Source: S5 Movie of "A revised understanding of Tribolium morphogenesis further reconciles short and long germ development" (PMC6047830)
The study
The author uses live imaging, cell tracking and labelling of small groups of cells in embryos of the beetle Tribolium castaneum to ask which blastoderm cells give rise to the embryo and which to the extraembryonic amnion.

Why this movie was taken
Individual cells are hard to track near the egg poles, so a patch was labelled and followed. The embryo, not described as mutant or treated, was injected with mRNA for NLS-tdEos, a nuclear photoconvertible protein. Unconverted protein is magenta, photoconverted protein cyan. A patch of nuclei in the posterior-dorsal blastoderm was converted with a 405 nm laser, 0.5-2 h before filming began. Confocal timelapse. A: maximum projection of one egg hemisphere, anterior left, ventral side of the egg down. B: one optical transverse section. C: average of 10 transverse sections. B and C are black in the first frame. The printed clock runs from 0 to 17 h 10 min, about 10 min per frame; no scale bar is visible.

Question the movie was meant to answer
Where are the labelled nuclei at each time, and how does the patch's shape and position change?

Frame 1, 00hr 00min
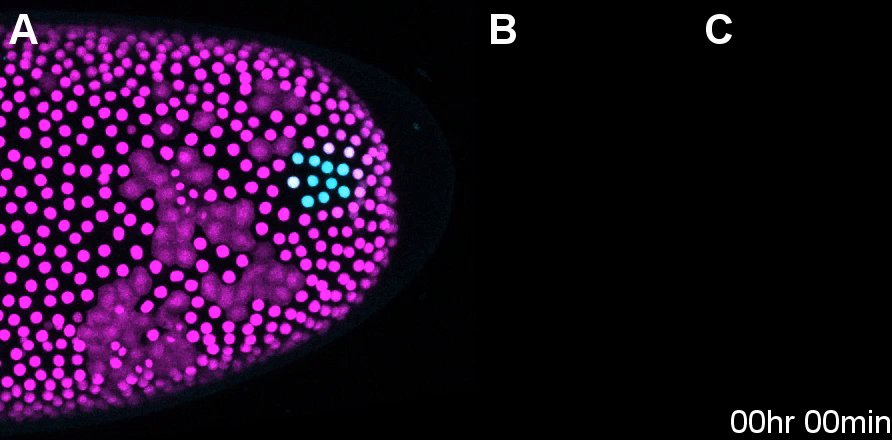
The Tribolium blastoderm is a single layer of nuclei, then cells, around the yolk. From other work, anterior-dorsal cells become the serosa, an outer covering with large polyploid nuclei. The remaining cells condense ventrally and posteriorly into the germ rudiment, which folds and is enclosed by serosa, with the amnion lining the cavity over the embryo's ventral face. Where the boundary between amnion and embryo lies in the blastoderm is what the labelled patch probes. Because converted NLS-tdEos persists in a nucleus and passes to its daughters, it reports descent rather than fate.

The embryo is still at blastoderm stage, with no folding and no obvious distinction between widely spaced serosal nuclei and a crowded rudiment. Clusters of cells are in mitosis: their nuclear envelopes have broken down, so unconverted NLS-tdEos floods whole rounded cells, while neighbours keep compact interphase nuclei. The discrete edges of that flooded signal suggest cytoplasm already partitioned around each nucleus. Small, bright nuclei among the clusters are probably new daughters reimporting the protein, so division is patchy rather than synchronous. The patch, roughly a dozen nuclei just dorsal of the posterior pole, is compact and in interphase; a few paler nuclei at its edge carry both protein forms, indicating partial conversion.

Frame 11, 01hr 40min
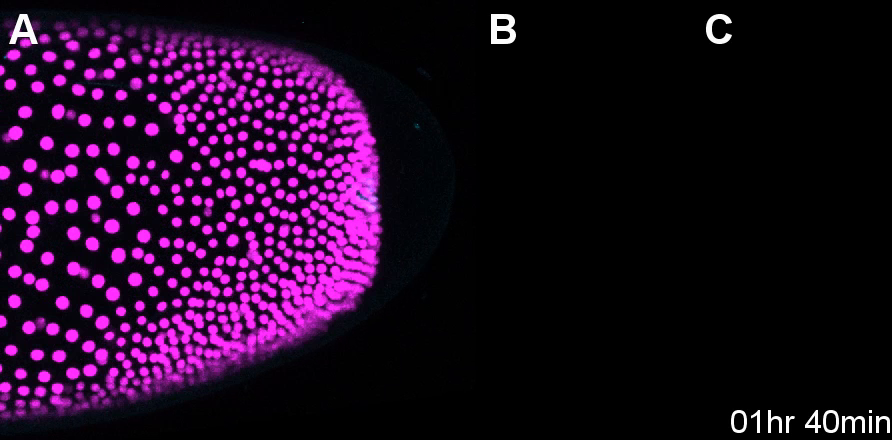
The blastoderm completes a patchy round of division and then flows toward the posterior pole, carrying the labelled lineage with it. Mitosis sweeps through most of the field by 30 min, leaving smaller, denser nuclei, which confirms that the earlier bright nuclei were new daughters. Labelled cells divide in the same round: some flood with converted protein at 20-30 min, and by 50 min the patch holds smaller, more crowded nuclei.

Serosa and germ rudiment are now distinguishable, with large, spaced nuclei anteriorly and crowded ones posteriorly and ventrally. The boundary shifts posteriorly as the rudiment condenses. Probably serosal cells flatten and spread while rudiment cells become columnar and contract.

The patch narrows against the pole by 1 h 20 min, and only a faint trace remains at 1 h 40 min. As the pole flattens away from the eggshell, the labelled cells are probably moving round it or starting to sink inward; this view cannot separate the two. Fading is unlikely, since the nuclei were bright 20 min earlier.

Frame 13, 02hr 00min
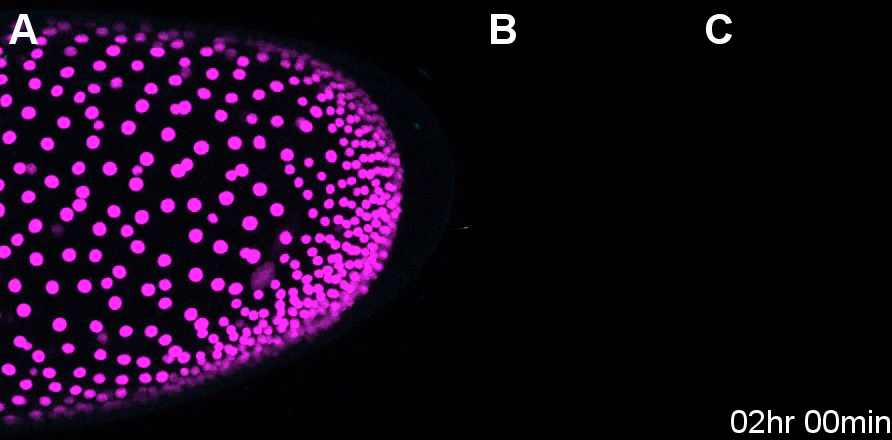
The serosa is taking over the surface quickly while the germ rudiment is drawn back into a crowded cap at the posterior pole. In 20 min the border between large, spaced nuclei and small, crowded ones sweeps posteriorly, most strikingly on the lateral face, and the rudiment nuclei left in view pile up toward the pole and ventral side. No wave of mitosis accompanies this, so flow and cell spreading, rather than new cells, probably drive it. From other work, serosal cells flatten as they expand.

The labelled lineage is out of sight by 1 h 50 min, continuing its movement out of this surface view. The flattened pole then rounds out again toward the eggshell, yet the patch does not reappear, so it has probably been carried round the pole or inward; the blank section panels cannot decide which.

One cell near the serosal border has NLS-tdEos spread through its cytoplasm at both later times, suggesting an isolated mitosis or a damaged nucleus.

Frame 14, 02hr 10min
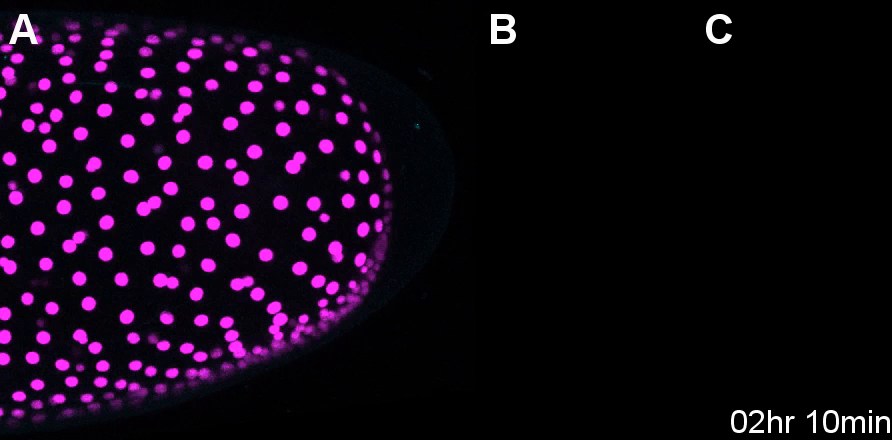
The serosa now covers almost the whole visible hemisphere, and its advance has sharply accelerated. In 10 min the crowded rudiment nuclei leave the lateral face and posterior cap, and large, spaced serosal nuclei reach the pole. Only a narrow, dim band of small nuclei remains along the posterior-ventral margin.

The sheet appears to be physically moving. The cell with NLS-tdEos spread through its cytoplasm, probably the same one as before, rides from well inside the lateral face to the posterior rim, still beside the serosal border. That argues against rudiment cells simply becoming serosa in place. No mitotic wave is visible, so serosal spreading coupled to rudiment contraction or folding is the likelier cause. In other work, serosa is drawn over the embryo as the amniotic folds form, but the fold itself is not resolved here.

The labelled lineage stays hidden, so whether it lies in a fold, inside, or on the far side is still open.

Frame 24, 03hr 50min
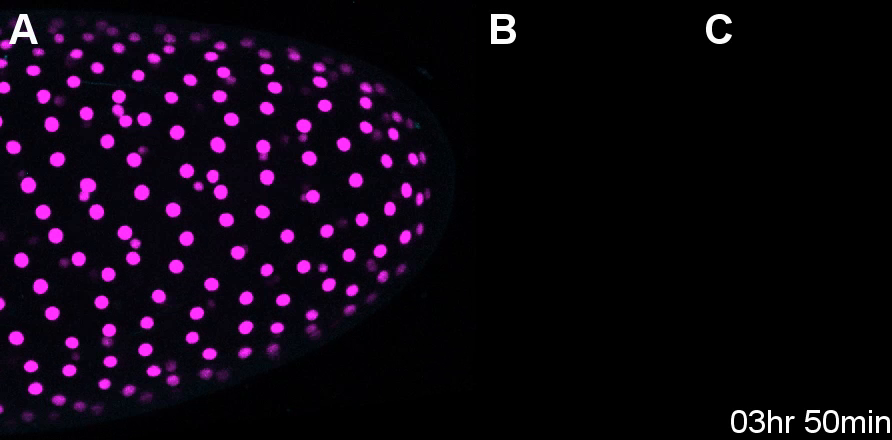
The serosa finishes covering the visible hemisphere and keeps flowing posteriorly as one sheet, slowing steadily. The last crowded germ-rudiment nuclei at the posterior-ventral margin are gone by 2 h 30 min. Serosal nuclei on the lateral face travel toward the pole by about two nuclear spacings per 10 min just before 2 h 30 min, falling to about half a spacing by 3 h 30 min, some eight spacings in all. Near 3 h 40 min the sheet shifts dorsally by roughly one spacing, then partly back, and is nearly still by 3 h 50 min. Nuclear spacing barely changes and no mitotic figures appear, so the sheet is now mostly translating, not stretching or dividing. In other embryos the serosa is pulled over the posterior pole and closes ventrally without dividing (PMC7645651); tissue drawn round toward that closure could explain this flow, but closure is out of view.

The posterior pole gradually rounds back toward the eggshell, as the early retraction does in other embryos (PMC13569860).

From 2 h 20 min, a blurred cluster of small nuclei lies beneath the posterior-dorsal serosa, moves posteriorly and largely fades by 3 h. It may be the rudiment's posterior end folded inward, though yolk cells are possible. One nucleus carrying both protein forms lies near it at 2 h 20 to 2 h 30 min. Isolated dim nuclei that change position beside the serosal nuclei are probably yolk cells.

The labelled patch itself stays hidden, which does not distinguish amnion from embryo.

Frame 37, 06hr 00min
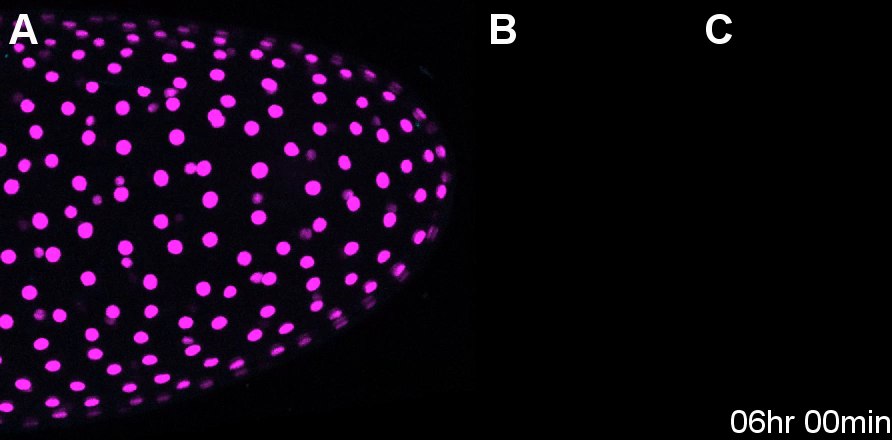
The serosa now behaves as a coherent, mature sheet. From about 4 h 10 min it slides ventrally, then anteriorly, across the lateral face. It slows by 5 h 20 min and barely moves after 5 h 40 min. Neighbouring large nuclei keep their arrangement and spacing throughout, with no mitotic figures, so this is bulk drift rather than cell rearrangement or growth. Internal movement of yolk and embryo probably drags or turns the sheet, perhaps as the germband elongates beneath it, though the germband is not visible here.

The posterior pole also finishes filling out, as serosal nuclei there move out toward the eggshell.

Small, dim nuclei slip past the serosal nuclei, leaving one partner and appearing beside another. That supports their being yolk nuclei in a separate layer beneath, moving independently of the epithelium.

No converted nuclei can be resolved at the surface, so the labelled lineage has not joined the visible serosa; its internal position remains unknown.

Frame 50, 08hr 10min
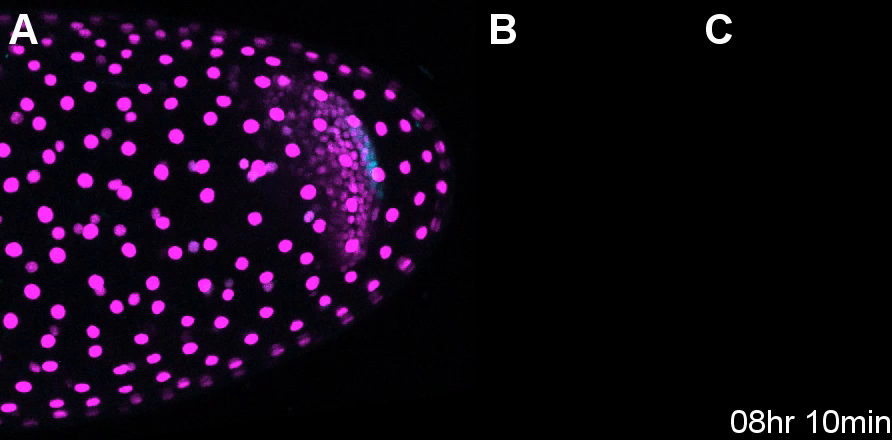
The posterior end of the germband, probably with its amnion, now comes up beneath the dorsal-lateral serosa, bringing the labelled lineage back into view. Only a faint haze shows near the pole at 7 h 20 to 7 h 40 min, but by 7 h 50 min a crowded crescent of small nuclei has abruptly appeared under the serosal nuclei, and by 8 h 10 min it reaches farther across the flank and its posterior edge has shifted anteriorly. Serosal nuclei hold their positions, so the germband slides beneath independently, probably driven by its elongation.

Converted nuclei form a blurred, narrow strip along the crescent's posterior rim, more drawn out by 8 h 10 min. The lineage was therefore carried inward beneath the serosa. It could be amnion seen edge-on at the fold, or the germband's posterior tip; the sections are still blank.

From 7 h 20 min, scattered small nuclei carrying both protein forms move beneath the serosa ahead of the crescent. They are probably yolk nuclei partly converted by the laser and displaced by the advancing tissue, though strayed labelled cells are possible.

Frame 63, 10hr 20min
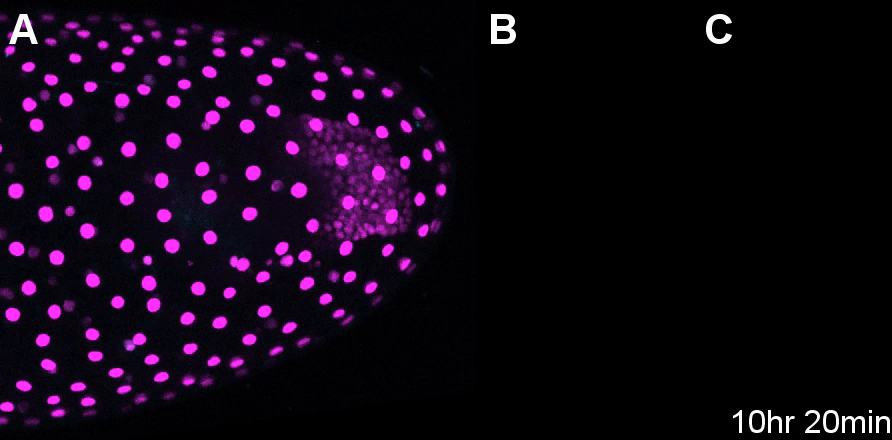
The germband's posterior end advances anteriorly beneath the stationary serosa in pulses, then sinks inward. It lurches forward at 8 h 20, 8 h 50 and 9 h 20 min, about every 30 min; the last two lurches carry the labelled cells one to two serosal spacings. Between lurches the visible cap shrinks or blurs, and the labelled cells recoil by about one spacing before 8 h 50 min. Because serosal nuclei do not shift, this is movement of the germband itself, probably driven by rhythmic contraction of yolk or embryo on top of elongation; 10-min sampling makes the period approximate.

The labelled lineage is now clearly a coherent, obliquely elongated strip several nuclei wide, with partially converted nuclei at its anterior end. This weakens the idea that it was only amnion seen edge-on. The blastoderm patch has elongated, probably through cell intercalation with division during germband extension. Its nuclei are about as crowded as neighbouring nuclei, but a projection cannot separate overlying amnion from embryo.

The strip blurs from its posterior end first by 9 h 40 min, and by 10 h only deep haze remains. Unlabelled neighbours fade too, so the tissue is probably descending into the yolk rather than losing protein. From 10 h 10 min, crowded nuclei without obvious conversion rise beneath the serosa near the pole, probably a more anterior germband region bending round it.

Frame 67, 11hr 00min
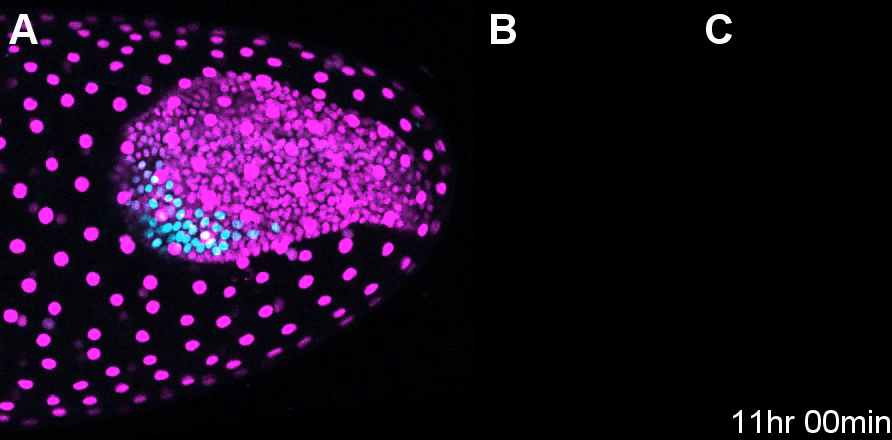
The germband's posterior end rises abruptly out of the yolk and presses up beneath the serosa. Until 10 h 40 min the converted nuclei are only a deep haze that briefly begins to resolve. The near-pole tissue expands and sharpens at 10 h 50 min, and within the next 10 min a continuous sheet of crowded nuclei extends from the pole to the labelled end. Converted and unconverted nuclei brighten together, confirming that the earlier fading reflected depth and that the near-pole tissue was more anterior germband. Serosal nuclei barely shift, so the germband moves independently, probably lifted by yolk displacement as well as by elongation.

The labelled lineage now forms an arc of some 40 nuclei around the germband's leading, posterior end, mainly toward one edge, with stragglers along that edge. About a dozen nuclei were obvious initially, so division has probably enlarged the clone. Its nuclei resemble their neighbours in size, but unlabelled nuclei lie between or beneath them, so overlying amnion is still possible.

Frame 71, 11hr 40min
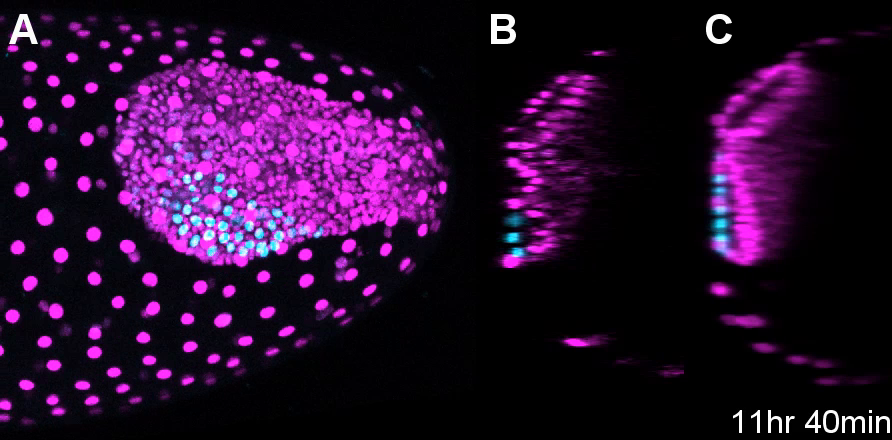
The labelled lineage now lies in the thin, outer, amnion-like layer. In the transverse sections, which first carry data at 11 h 10 min, converted nuclei form a single row just beneath the serosa, and a thicker, crowded, unlabelled epithelium lies deeper. A narrow dark gap, probably the amniotic cavity, separates the two in places. At the germband's edge the outer row curves into the deeper tissue, clearest as a loop at 11 h 10 min, so the two layers are continuous there. The projection had superimposed these layers. Position in the outer layer suggests amnion but does not fix fate, because cells could still pass round the edge.

The germband's leading end recoils slightly by 11 h 30 min, about half a serosal spacing, and regains its place by 11 h 40 min. Over the same 30 min the labelled cells move back toward the pole by about one and a half spacings, and unlabelled nuclei occupy the rim, so the outer layer shifts over the embryo, perhaps as tissue rolls around the posterior fold. The labelled arc becomes a broader, looser patch, with no obvious mitotic wave. Serosal nuclei barely move.

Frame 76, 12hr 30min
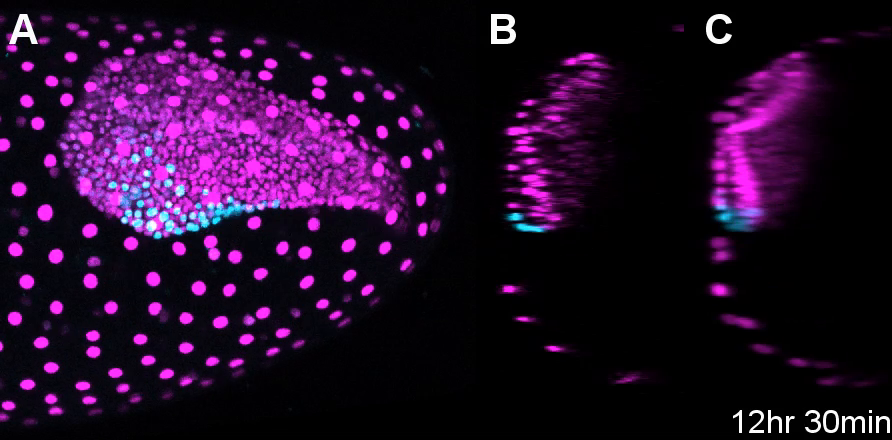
The labelled cells are rolling around the germband's lateral edge, the one facing the egg's ventral side, from the outer layer toward the deeper epithelium. In the averaged section they start as a column in the outer row, curve under the rim from about 11 h 50 min, and by 12 h 30 min span the edge, reaching the thick inner layer. At the surface, they concentrate into a crowded line along that edge, while the cells still on the outer face keep about the same spacing. The patch is thus being drawn across a fold instead of spreading as a whole: some of the lineage is probably entering the embryo, while the fate of cells still on the outer face is open.

Meanwhile the germband's posterior end pushes anteriorly in two lurches, reaching new positions by 11 h 50 and 12 h 30 min, with a slight recoil between them near 12 h 10 min. Its visible outline narrows toward the pole. Serosal nuclei barely move, and no mitotic wave appears, so tissue flow and probably convergence of cells drive the change, with the pulses adding to it.

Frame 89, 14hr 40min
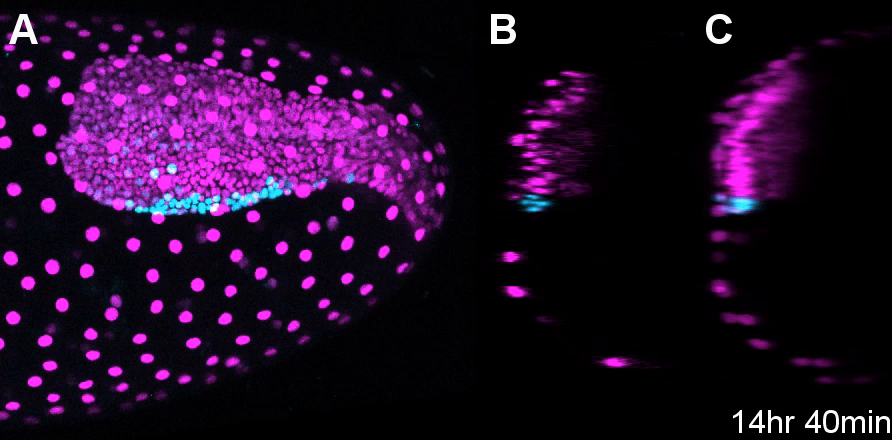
The labelled lineage continues rolling around the germband's ventral-facing edge, and most of it has now left the broad outer face. By 13 h 10 min the open patch has thinned to about half its cells, and by 14 h it is mainly a narrow row along the edge. The bright part of that row keeps its length after 13 h 30 min, while a sparse tail of labelled cells reaches farther toward the pole. In the sections, converted nuclei shift from the outer row to the rim and then to the margin of the thick inner epithelium. Together these views suggest that most visible labelled cells are joining the embryo's lateral edge. The few scattered nuclei left on the face are now farther apart; they may be spread amnion or simply the last to reach the edge.

The germband's posterior part narrows while its tip rocks forward, as at 13 h, and back with almost no net advance, and more anterior germband extends ventrally around the pole. Convergence and intercalation could explain the narrowing and the lengthening tail, though individual neighbour exchanges are not resolved. Serosal nuclei shift only slightly.

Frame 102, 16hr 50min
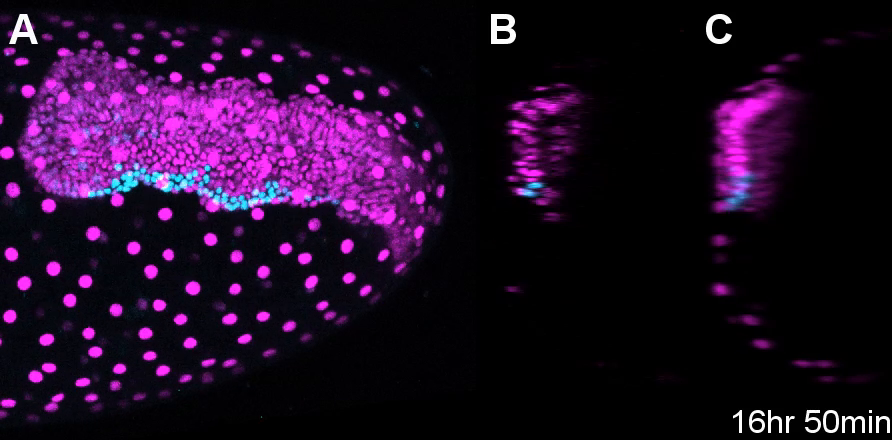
The germband resumes elongating while the labelled lineage settles into its lateral margin. The posterior end advances toward the head by about one serosal spacing beneath nearly fixed serosal nuclei, in small pulses reached near 15 h 30, 16 h 10 and 16 h 50 min, about 40 min apart. The bright labelled row lengthens by about 30% with it, and the tissue just behind the end narrows, as expected of convergent extension; individual intercalations are still unresolved.

The margin changes from a smooth edge to shallow indentations and bulges, and the converted nuclei follow this contour in uneven clusters. The bulges may be early segmental outgrowths, though buckling is possible.

In the averaged section, converted nuclei spread from the rim along the thick epithelium's margin, with unlabelled nuclei beyond them by 16 h 50 min. This strengthens the case for embryonic tissue. The two bright nuclei left on the outer face meet the margin by about 16 h 10 min, which favours late arrival over spread amnion for these cells. Paler, partly converted nuclei remain scattered nearer the end, and their layer is uncertain.

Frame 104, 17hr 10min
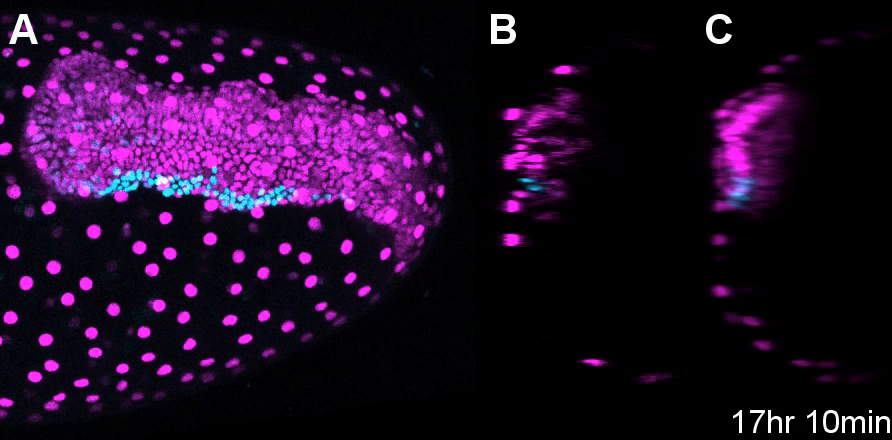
The germband changes little in these last 20 min. Its posterior end stops advancing and draws back very slightly, while the serosal nuclei stay in place. This is probably the recoil that follows each of its pulses of advance, though the movie ends too soon to show the next one.

The labelled lineage keeps its place as a long, clustered row along the germband's ventral-facing margin, following the same indentations and bulges. In the sections, converted nuclei remain within the edge of the thick epithelium, with unlabelled nuclei beyond them, and none is evident in a separate outer row. That persistence supports embryonic tissue for most of the visible lineage.

A compact posterior-dorsal blastoderm patch has therefore been carried inward, lain in the outer, amnion-like layer, then rolled around the edge and lengthened into lateral embryo. An amniotic contribution remains possible, especially from the paler, partly converted nuclei near the tip or cells out of view.

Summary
The Tribolium blastoderm separates into an outer serosa and a germ rudiment that is drawn inward and elongates beneath it. After a patchy round of mitosis, in which labelled cells also divide (0–50 min), the tissue flows posteriorly. The labelled lineage leaves view by 1 h 50 min, and large-nucleated serosa covers nearly the whole visible hemisphere at 2 h 10 min. The sheet keeps flowing toward the pole, ever more slowly, until about 3 h 30 min. With no mitotic wave, cell spreading and rudiment contraction or folding probably drive this.

The germband's posterior end appears beneath the serosa at about 7 h 50 min, carrying the lineage as an elongating strip, and advances in pulses with recoil between them. It sinks into the yolk by about 10 h and rises again by 11 h. Sections at 11 h 10 min place labelled cells in a thin, amnion-like outer layer. From about 11 h 50 min they roll around the germband's ventral-facing edge. By 14 h they form a narrow row, which lengthens after 14 h 40 min, and by 16 h 50 min most visible ones lie in the thick epithelium's margin. Tissue flow, probably with convergent extension, explains this best.

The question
Partly answered. The labelled nuclei begin as a compact patch of about a dozen just dorsal of the posterior pole (0 h). They are hidden from 1 h 50 min to about 7 h 30 min, form a strip from 8 h 10 min to 9 h 20 min, and are again lost in depth around 10 h 20 min. By 11 h some 40 nuclei form an arc at the germband's posterior end. They gather at the ventral-facing edge by 12 h 30 min and end as a long, clustered row there at 17 h 10 min. From 11 h 10 min, the sections show the shift from outer layer to thick epithelium, supporting lateral embryonic fate for most visible cells. Hidden intervals, untracked individuals and paler nuclei near the tip leave some amniotic contribution possible.

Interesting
1. The serosa and germband move independently. The serosa flows posteriorly as a coherent sheet until about 3 h 30 min, drifts ventrally and then anteriorly from about 4 h 20 min to 5 h 30 min, and then stays put while the germband travels beneath it. In other embryos the germband can also rotate within a fixed serosa (PMC13569860). The layers may be only weakly coupled, perhaps through yolk. I am confident of the independence, not its cause. Tracking both layers while cutting the serosa or locally disrupting yolk would test this.

2. The germband moves rhythmically. It lurches forward at 8 h 20, 8 h 50 and 9 h 20 min, about 30 min apart, and later roughly every 40 min (for example 11 h 50, 12 h 30, 13 h, 15 h 30, 16 h 10 and 16 h 50 min), usually recoiling in between. Another labelled embryo of the same study shows similar 40-min pulses under its serosa, so this is unlikely to be peculiar to one egg. The larger sinking at about 10 h and rise by 11 h may be part of the same yolk movements. The pulses are clear, though 10-min sampling blurs the period; contraction of yolk or embryo as the cause is a guess. Faster imaging of yolk actomyosin, with local inhibition, would test this.

3. The germband margin becomes indented from about 14 h 40 min to 16 h 50 min, with labelled nuclei following the contour in clusters. These bulges could be early segmental outgrowths or buckling; my confidence is low. A live segmental reporter, or limb-marker staining at matched stages, would distinguish them.

